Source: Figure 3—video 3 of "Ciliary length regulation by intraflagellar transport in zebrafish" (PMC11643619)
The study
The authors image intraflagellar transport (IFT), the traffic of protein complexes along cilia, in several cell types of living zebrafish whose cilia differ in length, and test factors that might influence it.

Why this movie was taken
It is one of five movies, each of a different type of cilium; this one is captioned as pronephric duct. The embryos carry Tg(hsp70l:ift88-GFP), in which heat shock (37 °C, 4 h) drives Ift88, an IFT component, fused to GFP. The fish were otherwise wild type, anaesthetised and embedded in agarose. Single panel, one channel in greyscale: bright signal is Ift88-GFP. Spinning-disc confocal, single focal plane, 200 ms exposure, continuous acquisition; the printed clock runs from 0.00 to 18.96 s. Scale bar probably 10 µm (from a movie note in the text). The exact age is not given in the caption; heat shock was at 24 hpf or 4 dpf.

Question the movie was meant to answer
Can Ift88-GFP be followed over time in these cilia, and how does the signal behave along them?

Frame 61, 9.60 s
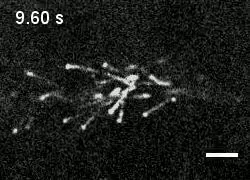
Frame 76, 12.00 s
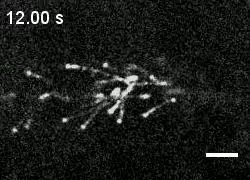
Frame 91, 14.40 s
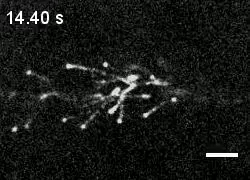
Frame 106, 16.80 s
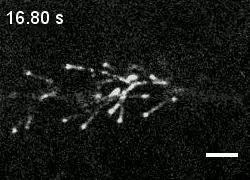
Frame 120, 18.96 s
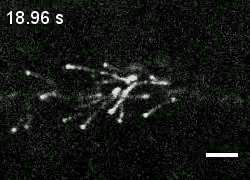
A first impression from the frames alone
One outgoing Ift88 train seems to speed up about twofold along the shaft, and cargo is densest where transport is slow. Seen: the following train was tracked at about 1.1 µm/s near 5-6 µm, about 0.8 µm/s from 5.9 to 7.5 µm, then about 1.5 µm/s out to 11 µm. Earlier beads in this cilium moved at 0.7-0.9 µm/s close to the knob, and others farther out at 1.3-1.5 µm/s. The proximal stretch is much brighter than the shaft beyond it, where separate beads can be resolved. Established: in C. elegans sensory cilia, anterograde speed rises between the middle and distal segments as one kinesin-2 hands over to another. At constant flux, slower trains sit closer together and give more signal per length. Inference: speed may depend on position here, through a motor handover, a change in the axoneme or crowding near the base, and the bright stretch may partly be a queue of slow trains. Against it: one earlier bead already moved at 1.5 µm/s at 5.5-7 µm, and the static spot near 7.5 µm could bias the measured position.

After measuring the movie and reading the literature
One train seems to speed up; cause unproven
In one zebrafish kidney-duct cilium, 1 of the 3 outgoing cargo trains followed through the same stretch clearly seems to speed up, but constant-speed trains added to the same recording look that bent in 12-19% of trials, so a change of speed is not shown, and the true speeds are probably about half those first quoted.

Cilia are built by protein trains that run from base to tip and back. In one kidney-duct cilium the first reader saw an outgoing train nearly double its speed, and proposed a motor handover, a change of axoneme or a queue near the base.

What was not tested comes first. No motor was impaired in duct cilia, the static spot was not isolated as a cause, and no correction was made for choosing a train because it bends. Mechanism is therefore untested.

The bend is in the pixels. The train runs at about 0.4-0.5 µm/s, then about 0.7-0.9 µm/s beyond 3.8 µm, a ratio of 1.5-2.4 in all 27 ways of drawing it. These speeds are half the reader's: the paper prints the same field, and landmarks suggest that the movie bar is 5 µm if the figure's is 10 µm. Of the 120 frames, 80 are distinct.

It is weak evidence. Constant-speed trains added to the same kymograph appeared to accelerate 1.6-fold or more in 16-19% of trials and 2.4-fold or more in 12-14%. The test is also weak in the other direction, so an artefact is likely but not proved. Of three trains followed through this stretch, one speeds up, one slows and one gives opposite answers by method. Another speeds up, but farther out. Pooled over trains, the second half of the movie rises and the first half does not steadily do so. The bright basal stretch is about threefold brighter, without a matching slowing.

The paper plots speed against position only for ear crista cilia and calls outgoing speed relatively constant. In three of three cilia of one wild-type crista movie I find a small rise, from 0.41-0.47 to about 0.55 µm/s, beyond a simulated spread of 4%, and in five of six half-movie tests. Against it: the paper's 11 cilia are flat; my returning trains are equal or slower near the base, where the paper's are faster; none of five kif3b cilia excludes no change; three of four kif17 cilia go down, though those are too noisy to use. Curvature or a bias near the base remains open.

A rise along the proximal cilium is known in C. elegans; mouse olfactory cilia use both motors throughout.

Verdict: one bent track in one duct cilium, probably a measurement effect; position dependence and handover are not shown. The crista gradient is a lead for remeasuring raw kymographs.

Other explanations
1) Real but train-specific change of speed, about 25%. For: T3 and T1 bend robustly, at different places. Against: T3 within the null; T1 was not given a null. 2) Position-dependent speed through motor handover, axoneme change or basal crowding, about 15% in this cilium; mechanism wholly untested. For: second-half pooled rise; crista rise in 3 of 3 cilia. Against: 1 of 3 trains in the stretch; E1 slows; first half without steady rise; pooled speed falls again at 6.6-7.2 µm; mean crista speeds normal without Kif17 or Kif3b. 3) Shaft tilt, about 5%. A fixed tilt should slow every train in the stretch; E1 is not slow there; returning trains too noisy to use. 4) Queue of slow trains making the bright stretch: cannot tell. Against: no threefold slowing seen there. A standing pool, an overlapping cilium or focus would look the same.

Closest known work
Nearest: PMC11043347 (passages opened, C. elegans single molecules): motor velocity rises along the proximal cilium and trains are said to accelerate as OSM-3 replaces kinesin-II. Same kind of rise; other animal and cell, with motor evidence that is absent here. Left as new: only whether a zebrafish cilium does so, which is not shown for the duct. PMC11643619 (source, opened): same cilium printed; position profile for crista only, reported constant. PMC5331336 (passages opened, C. elegans IFT dynein): position-dependent speed and flux, with slowing in the transition zone; the flux test proposed here was done there. PMC4284812 (passages opened, mouse olfactory cilia): both kinesin-2 motors run the whole axoneme and Kif17 is dispensable, against a simple handover. PMC11148470 (listed, not opened): Leishmania IFT speed and beating.

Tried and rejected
Centroid tracking jumped to a crossing train in T2. Pooled speeds in 4 other duct cilia: errors too large, opposite trends. One early synthetic control drifted by about 20% through its own spread of train speeds, so 25 were used. kif17 cilia: implausible jumps, no genetic conclusion. Drift: this knob under 0.6 px, other knobs up to about 1 px over the movie, against some 18 px of train travel. Dimming over time was not modelled. Not run: null for T1, null away from the spot, speed in the neuromast and spinal cord movies.

